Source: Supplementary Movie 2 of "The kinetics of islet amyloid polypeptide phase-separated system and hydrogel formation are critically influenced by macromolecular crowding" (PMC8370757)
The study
The authors use rheology and live confocal microscopy to examine IAPP, a peptide deposited as amyloid in type 2 diabetes, in solutions with an added viscous agent (glycerol) or polymer crowder (dextran or Ficoll). The system is purified and cell-free.

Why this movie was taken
It is the dextran condition. 3.6 µM synthetic IAPP, 0.4 µM biotinyl-IAPP and 0.08 µM avidin D fluorescein were incubated with 6% dextran (about 70 kDa) at 25°C in one well of a 96-well plate. Green is fluorescein reporting labelled IAPP assemblies; dextran is not labelled. After a title card there is one panel: a 3D Imaris reconstruction of confocal z stacks (10× objective, 5 µm steps) in a gridded box, with the air–water interface at the front and bulk solution behind. The area covers 1417 × 1417 µm. Stacks were collected without gaps for at least 15 h; the exact interval is not given. A colour bar at lower right is labelled Time; the small scale bar text is hard to read.

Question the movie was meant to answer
How do labelled IAPP assemblies change in number, distribution and motion near the air–water interface over time when dextran is present?

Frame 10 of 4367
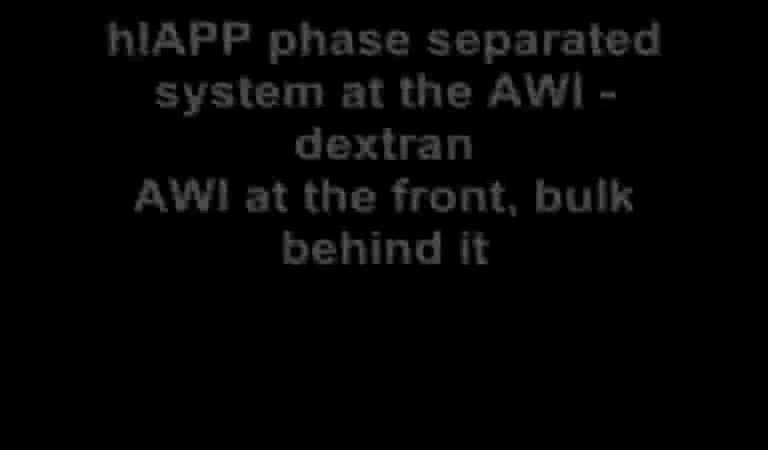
Human IAPP is a 37-residue, positively charged, amphipathic hormone that pancreatic β-cells co-secrete with insulin, and in type 2 diabetes it deposits in islets as amyloid. Here it acts alone, with no cells, membranes or chaperones. In other work, IAPP monomers adsorb to the air–water interface, where their hydrophobic faces turn toward air; this concentrates and aligns them, so the β-sheet nuclei that seed fibrils form more readily there than in bulk. About one peptide in ten carries biotin, which binds the fluorescein-avidin, so the signal should become visible where labelled peptide gathers into assemblies. Fluorescence alone cannot tell a liquid droplet from a gel or a fibril cluster, and multivalent avidin could cross-link some peptides.

Unlabelled dextran could pull in two directions: excluded volume favours compact, associated peptide, while higher viscosity slows diffusion and the encounters that build assemblies. The experiment asks how these effects shape the number, distribution and motion of assemblies near the interface.

The state of the peptide cannot be judged yet, because this frame holds only the title card. Its phrase "phase separated system" is the authors' description, which the coming frames must support through the assemblies' shape, merging and movement.

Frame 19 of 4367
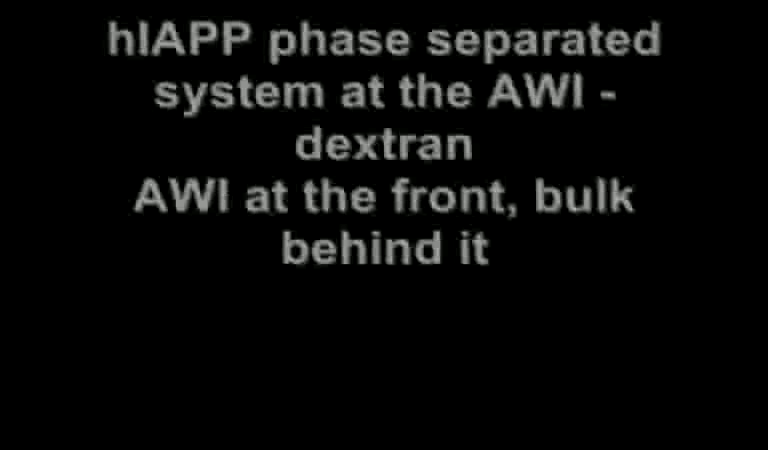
The IAPP has not been shown yet: the title card is only fading in, so this interval says nothing about whether the peptide has adsorbed, assembled or moved.

The card does fix the geometry for what follows. Assemblies at the front will lie at the air–water interface, and those behind will lie in the dextran-containing bulk. If labelled IAPP gathers first at the front, that would fit assembly at the interface, although assemblies formed in bulk and then carried there could look the same. The first reconstruction also need not show the peptide's starting state, because IAPP could begin to associate during mixing and setup, before the first stack was collected.

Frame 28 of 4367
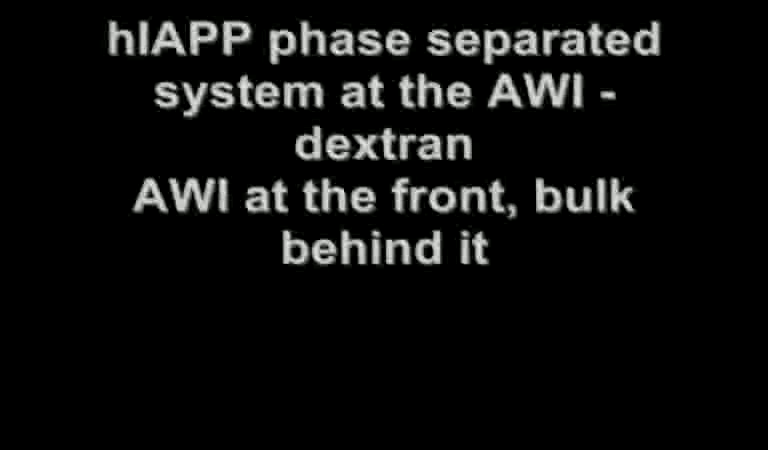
The IAPP is still out of view: only the title card has brightened, so this interval gives no evidence about adsorption, assembly or movement of the peptide, and the earlier notes stand.

When the reconstruction appears, it will show only the late, large end of assembly. IAPP oligomers and single amyloid fibrils are nanometres across, far below what a 10× objective with 5 µm steps can resolve, so each visible object will probably hold a very large number of peptides. A dark region would therefore not mean that IAPP there is monomeric, since small assemblies could be present but too dim or too dispersed to see.

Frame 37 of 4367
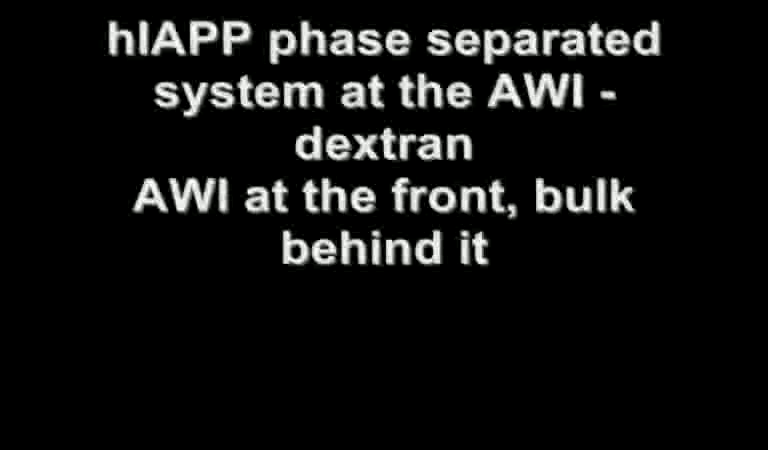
The IAPP still cannot be seen: only the title card has brightened further, so this interval shows nothing about adsorption, assembly or movement of the peptide.

The mixing ratio does bear on how to read the signal once it appears. Avidin has four biotin sites, so 0.08 µM avidin offers about 0.32 µM sites to 0.4 µM biotinyl-IAPP. If binding is near complete, little avidin should remain free of peptide, and the fluorescein should mostly follow IAPP. Each avidin could then hold up to four peptides together, which is the basis of the cross-linking concern raised earlier. Avidin is also a positively charged protein that might adsorb to the air–water interface itself, so a faint, even layer at the front would be weaker evidence for IAPP assembly than discrete bodies that grow or merge.

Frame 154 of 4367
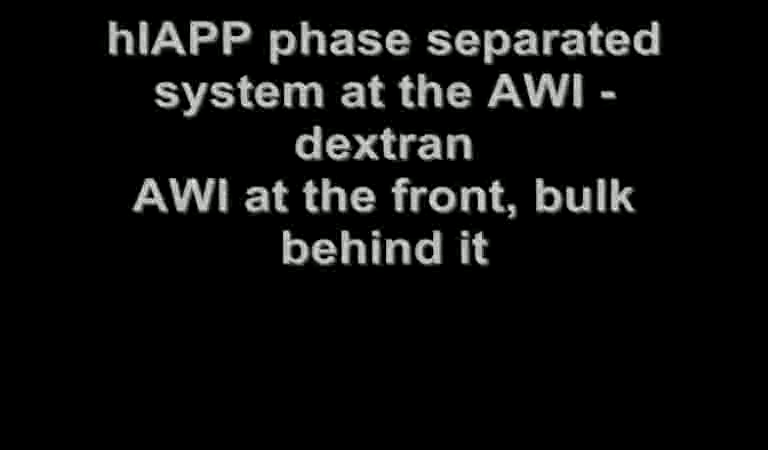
The IAPP is still hidden: the title card held and is now fading out, so this interval adds nothing about adsorption, assembly or movement of the peptide.

Movement of the assemblies, once visible, can be judged against diffusion. Dextran at 6% probably makes the solution a few times more viscous than water, so a body about 5 µm across should wander only some tens of micrometres in an hour by Brownian motion, and larger ones less. If many assemblies travel much farther, or drift together in one direction, the likelier cause would be flow of the liquid or of the interface, driven by evaporation, temperature differences or uneven surface tension, rather than the peptide's own diffusion. Neighbours that close in on each other while others stay put would instead suggest attraction between assemblies, for example through the deformed surface around them.

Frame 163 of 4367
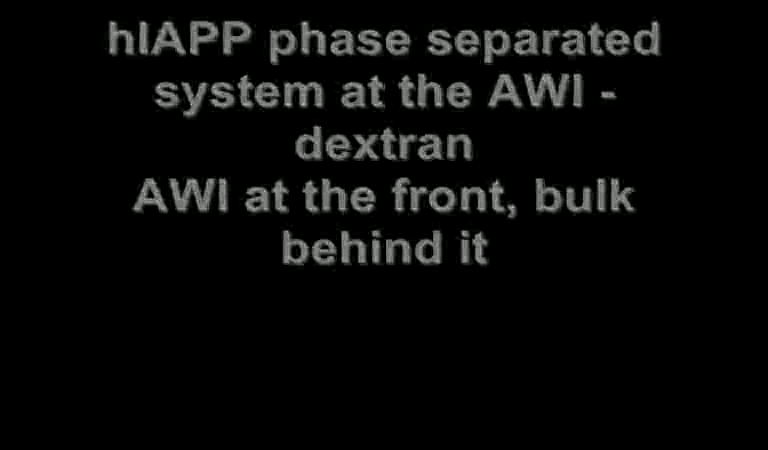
The IAPP is still out of view: the title card has only dimmed further, so this interval shows nothing about adsorption, assembly or movement of the peptide.

Once assemblies appear, a change in their number will have several possible causes. A rise could mean new assemblies forming, existing ones growing large enough to detect, or bodies arriving from the bulk. A fall could mean merging, but also dissolution, sinking away from the interface or drift out of the imaged area. Merging would be supported if two bodies meet and leave one larger body in their place. If that body then rounds up, its contents can probably still flow as a liquid; if the partners stay stuck together with their outlines preserved, a gel or fibril-rich material is more likely, although the coarse 5 µm steps could hide the boundary between small partners.

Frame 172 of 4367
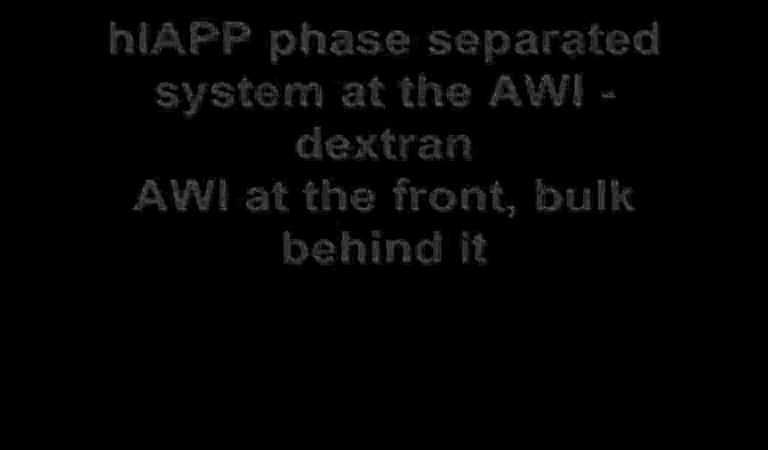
The IAPP is still out of view: the title card has faded almost to black, so this interval shows nothing about adsorption, assembly or movement of the peptide.

Supply of peptide will matter for how long assemblies can keep growing. If the well holds 100–200 µl, which is a guess because the volume is not given, 4 µM total IAPP would be roughly tens of times more peptide than a single layer at the air–water interface could hold. The bulk could therefore probably keep feeding assemblies at the front after the surface itself fills, with dextran slowing delivery by diffusion. Growth of the bodies without loss of neighbours would fit such recruitment from solution, whereas growth of some while others shrink or vanish would point to merging or exchange of peptide between them.

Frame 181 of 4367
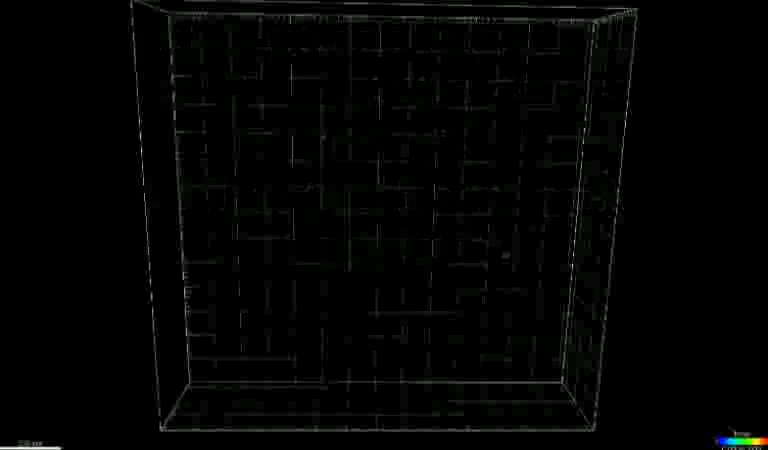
The imaged IAPP solution comes into view for the first time and is nearly empty of visible assemblies: one faint, diffuse body can just be made out toward one side of the volume, and no other can be told apart with confidence. The thin straight lines belong to the reconstruction's box and grid and are not fibrils. The box and its markings are already close to full brightness, so this darkness is not mainly a fade-in, and most IAPP is probably dispersed or held in assemblies too small or dim to detect. Assembly had nevertheless begun if that body is labelled peptide, perhaps during mixing and setup.

The interface could still be occupied. In other work, 4 µM IAPP in water began to lower surface tension after about a minute and a half, while a gel at the air–water interface took about half an hour to form (PMC4989184). Dextran would slow that delivery a few-fold. A delay before many visible bodies appear would then probably reflect the time IAPP needs to nucleate and gather, or for assemblies formed elsewhere to reach this field, rather than slow arrival of single peptides at the surface.

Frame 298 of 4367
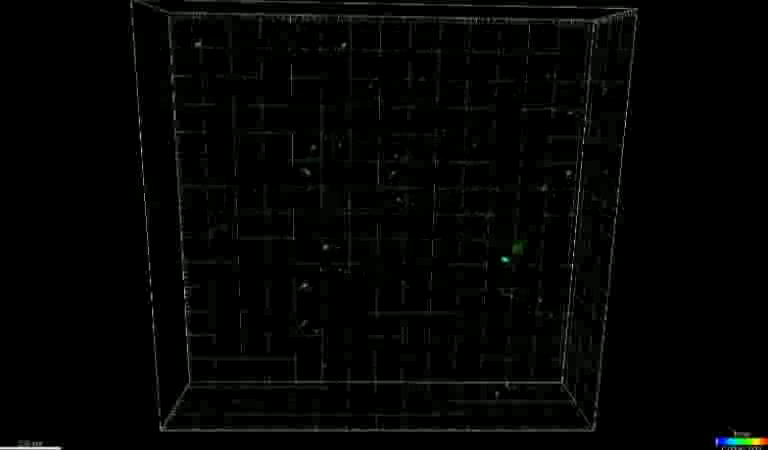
IAPP assemblies are now being carried into the field and settling there, going from one faint body to well over a dozen at scattered sites. Several of the newcomers can be followed as they arrive. One glides about 380 µm along the upper edge toward the corner opposite the diffuse body in roughly 7 minutes, if the movie covers 15 h evenly, and then stays put; others enter from the diffuse body's side. A free 5 µm body should diffuse only about 10 µm in that time, so flow of the liquid, not diffusion, moves them. These assemblies had therefore already formed somewhere else in the well, and their scattered appearance is not a map of nucleation sites.

Once a body stops it holds its place, although its neighbours may still be moving. That contrast suggests capture, for example by a peptide film at the interface, or entry into a layer of still liquid; this view does not show depth clearly enough to choose. The strongest signal comes from the diffuse body and a compact one that appears beside it within a few minutes, too abruptly for slow growth there, so it probably arrived too. The two stay separate.

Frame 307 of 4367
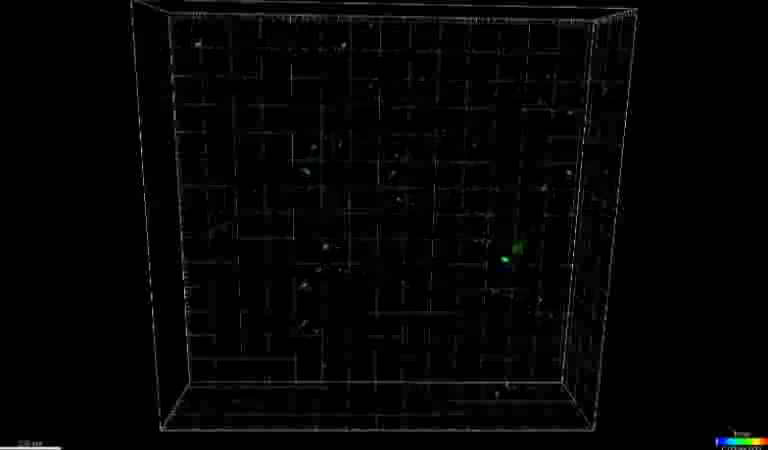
The settled IAPP assemblies keep their places while delivery of new ones continues. The compact body and its diffuse neighbour hold their positions and separation, with no sign of merging or attraction. Below the pair, a small body slides about 50 µm toward the opposite side, at roughly 30 µm per minute if the movie covers 15 h evenly. Stage drift would have carried the pair along as well, so the moving body is being carried by liquid that flows past the settled ones, or it has not yet been captured.

This interval lasts only a couple of minutes, so the pair's stillness says little about whether its members are liquid, gelled or held in place. The compact body's change of hue comes from video compression, not from the peptide. The same compression leaves most of the small bodies in the grid's neutral tone, so only the pair shows clear fluorescein colour so far, but the way the others glide in and come to rest marks them as probable IAPP assemblies too.

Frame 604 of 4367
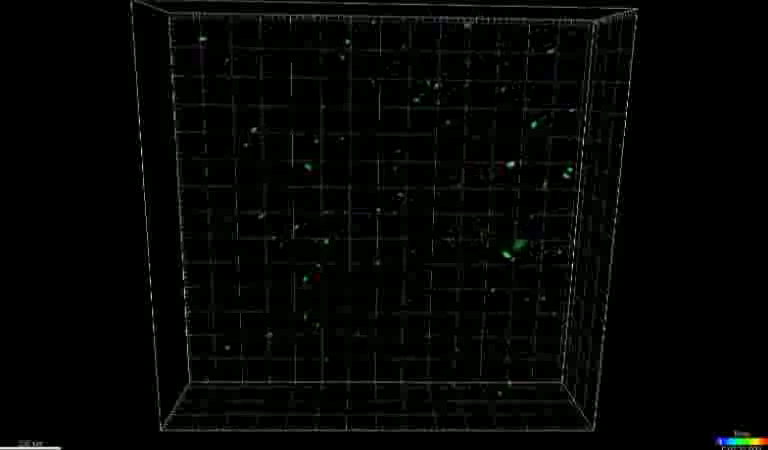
Labelled IAPP assemblies keep streaming in from the pair's side and settling, and this delivery supplies many of the new bodies. The two bright bodies above the pair both glide in before they stop, and another comes to rest beside an older body at the box edge to form a doublet. The small cluster on the opposite side gathers as bodies arrive there one after another. Late in the interval two further bodies cross several hundred micrometres and are still moving at its end. They travel in one direction, toward the cluster's side and slightly away from the upper edge, at tens of micrometres per minute if the movie covers 15 h evenly. That shared heading and speed mean flow, not diffusion. Most new bodies reach full brightness within minutes, so little growth from undetectable nuclei is seen in place.

One small arrival lands almost against the compact body. Its centre lies roughly 25 µm away, and it neither fuses nor is absorbed, which gives the first hint that touching neighbours do not flow together quickly. The compact and diffuse bodies keep their spacing. Several settled bodies also creep roughly 10–20 µm, largely against the heading of the arrivals, while the box stays fixed. What they are settling on may itself be shifting.

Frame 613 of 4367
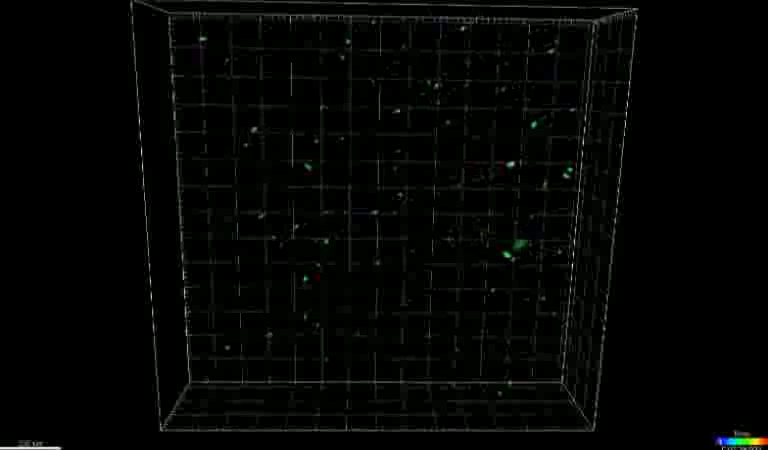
Two labelled IAPP assemblies complete their journeys and come to rest while the settled ones hold still. One, in the upper part of the volume, glides roughly 65 µm or more in less than two minutes, if the movie covers 15 h evenly; its path runs on directly from its earlier positions, so it is one body moving and not one vanishing as another appears. The second, near the middle, covers only about 20 µm. It had been moving about twice as fast just before, so it is slowing as it reaches its site.

Both share the same diagonal heading, from the pair's side toward the cluster's side, which means they are carried by flow. Stage drift cannot explain it, since the compact–diffuse pair and the other bright bodies stay put. The movers probably ride in liquid at a different depth and slow where they enter a stiller layer or attach to a peptide film, but this view cannot establish depth. Neither merges with a neighbour. The number of assemblies barely changes here, because both were already in view.

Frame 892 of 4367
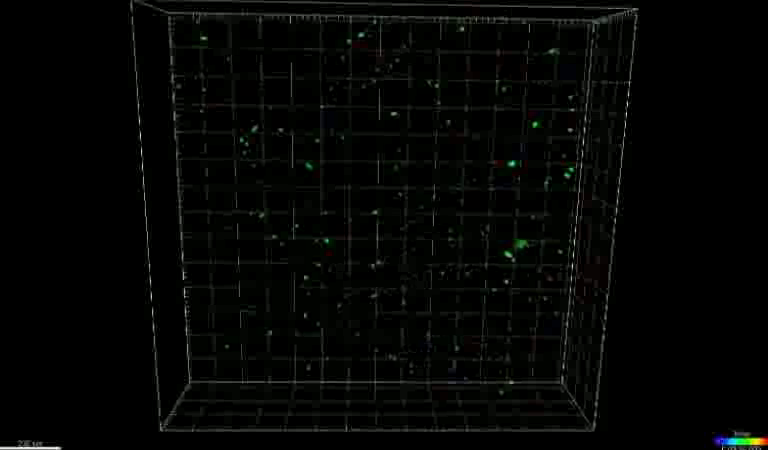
Labelled IAPP assemblies go on arriving by flow and settling across the field. The longest journey covers about 560 µm from near the upper edge to a place close to the cluster in about 10 minutes, if the movie covers 15 h evenly. Others stop below the compact–diffuse pair, and a group streams through the lower middle of the volume. Nearly all newcomers reach their full signal within a few minutes, and most of them follow a visible path from the pair's side. Delivery of ready-made assemblies, not nucleation and growth on the spot, therefore supplies most of the increase. Faint smudges strung along the paths are partly compression traces left behind by moving bodies and should not be counted.

The earlier bright bodies stay within about 5 µm of their positions for this hour, less than free diffusion should allow, although liquid is clearly streaming somewhere in the same volume. So they are either held, for instance in a peptide film, or sit in a layer the flow does not reach. The compact body gains no clear signal, no merging is evident, and nothing distinguishes liquid from gel.

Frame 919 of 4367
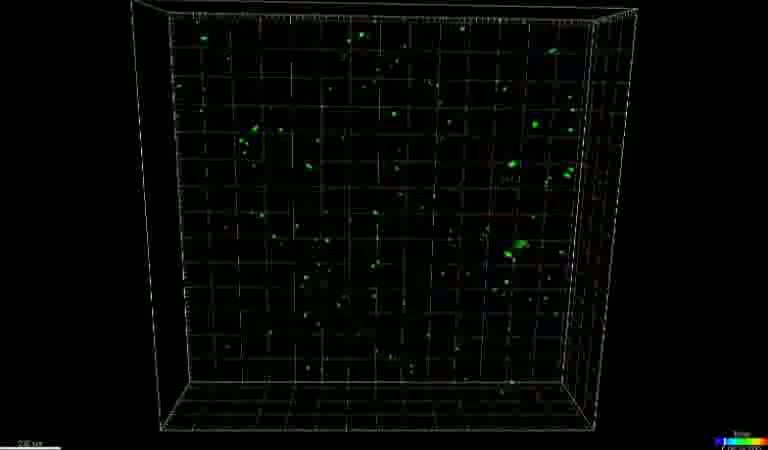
The settled IAPP population is essentially steady over this short interval: the compact–diffuse pair, the bright bodies beyond it and the small cluster on the opposite side all keep their positions and spacing, with no merging or growth. Delivery has not stopped, because one faint body slides inward from the box edge and passes just below a bright body above the pair, on the same heading as earlier arrivals. If the movie covers 15 h evenly, this is only about six minutes. The stillness of the settled bodies beside a moving one rules out fast flow carrying them, and fits either capture or a layer of still liquid.

Many small points sharpen together across the whole volume, and the faint smudges across the lower middle clear at the same moment. Peptide would not nucleate or dissolve everywhere at once, so this is a refresh of the compressed video, and neither change counts as assembly or loss. The smudges that clear lay largely along paths that arriving bodies had just taken.

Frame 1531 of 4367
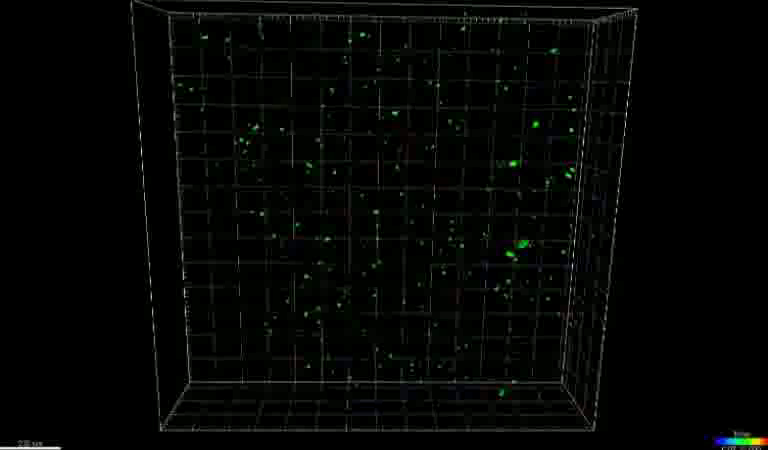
Labelled IAPP keeps adding visible assemblies, about thirty distinct new bodies in this interval, and many of them are again seen to glide in before they settle. Arrivals come to rest between the compact–diffuse pair and the middle of the volume, and others in the upper part of the volume. They move at roughly 30 µm per minute, if the movie covers 15 h evenly, and slow before stopping; most are traced in the first half of the interval. Supply from elsewhere in the well remains the main source. The body beyond the lower rear edge is not a newcomer, since it was already there; its sudden brightening coincides with a video refresh and is weak evidence of peptide uptake.

The diffuse body, by contrast, becomes brighter and better defined while the compact one beside it barely changes. It may be recruiting peptide or condensing, although compression exaggerates the steps. The larger settled bodies shift by only about 5 µm in about two hours, when a free 5 µm body might wander perhaps 30 µm, so they are confined. An interfacial film is not secure as the anchor: nearly all bodies project inside the box's rear outline, so many may lie deeper.

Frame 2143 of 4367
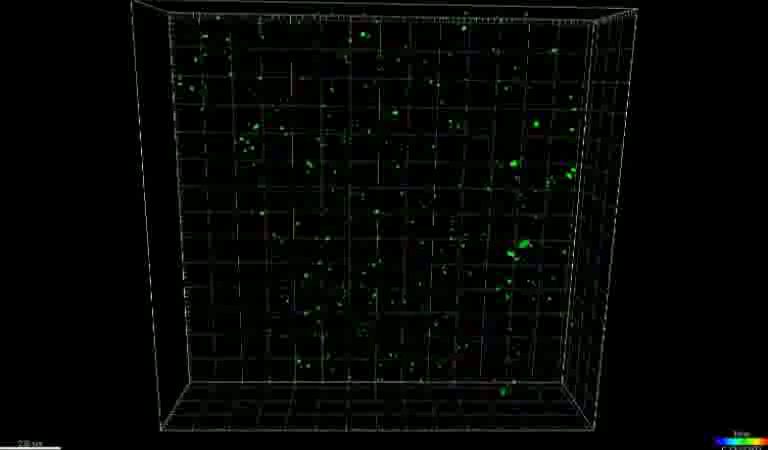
Delivery of labelled IAPP assemblies has slowed: about ten distinct bodies join in these two hours, if the movie covers 15 h evenly, compared with some thirty in the interval before. Several collect in the upper corner on the cluster's side, where one can be followed gliding in over about 230 µm before it stops. The flow that brings them therefore persists, but fewer bodies ride it, perhaps because the supply of loose assemblies in the bulk is running down. Many faint points change together late in the interval through a video refresh and do not count.

The compact–diffuse pair, the bright bodies above it and the cluster keep their sites, with no merging, which further supports confinement. The pair itself is a poor test of fusion, because its members stay roughly 60 µm apart, centre to centre. The small body that settled against the compact one is a better test, and after many hours it still shows as a separate spot. Gelled or fibril-rich bodies that cannot flow together would fit, as would liquid ones kept apart by a surface film of peptide. Small bodies survive beside large ones, so peptide is not visibly passing from small to large.

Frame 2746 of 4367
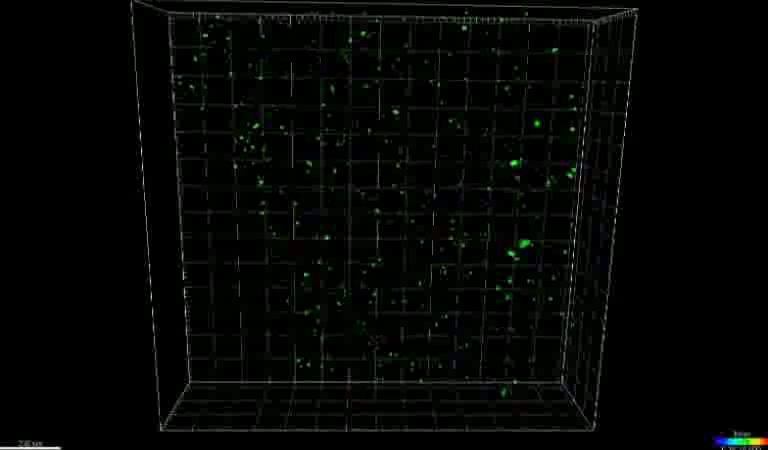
Labelled IAPP still gains a few assemblies, about ten in this interval, and some are plainly delivered and not formed in place. One enters from the pair's side, crosses several hundred micrometres of the upper half of the volume in about ten minutes, if the movie covers 15 h evenly, and stops there. A second slides a short way to a new site below the cluster. Another body comes up below the cluster within minutes, without a long visible path; it could have dropped in from another depth or grown past the detection limit. All of them persist, so they are more than video flicker.

One body near the upper edge ends dimmer and smaller. Dissolution, a change in depth and compression are all possible; a single loss is no sign of coarsening. The diffuse body reaches roughly twice the signal it had a few hours earlier, while its compact neighbour has stayed level, so slow recruitment or condensation in one body is possible even as others do not grow. The pair and nearby bright bodies keep their spacing, with no clear merging, which still fits confinement.

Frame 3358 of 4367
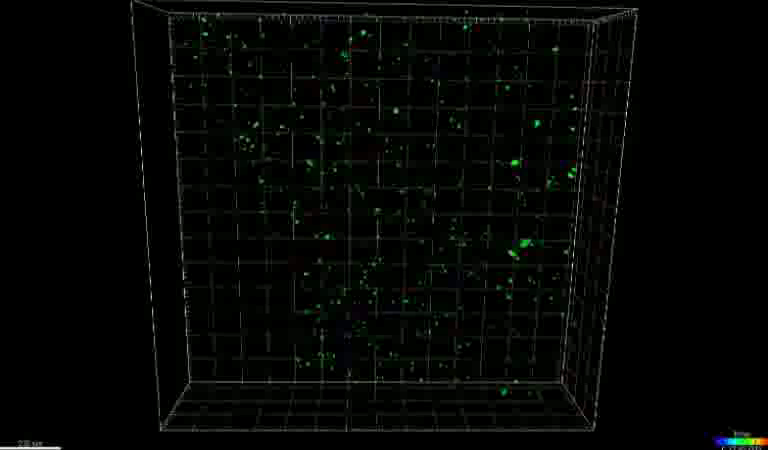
Labelled IAPP assemblies continue to join slowly, about ten clear additions in this interval, mostly small ones. At least two are seen to slide in from the pair's side and stop in the half of the volume nearer the cluster, so delivery by flow continues at a low rate. Others come up more gradually, and there local growth past the detection limit is as likely as arrival. A body near the upper edge strengthens several-fold in steps over the second half of the interval. That is probably real uptake of labelled peptide or of assemblies too small to see, since some of the steps fall between video refreshes. A faint patch between the compact–diffuse pair and the middle of the volume appears early and fades again, which probably reflects compression.

The pair keeps its gap, and the bright bodies and cluster stay within about 5 µm of their sites, with no clear merging. If the movie covers 15 h evenly, confinement has lasted roughly two more hours. Small bodies survive beside large ones, so coarsening is still not evident; slow exchange of peptide in dextran or gelled, fibril-rich bodies could explain this.

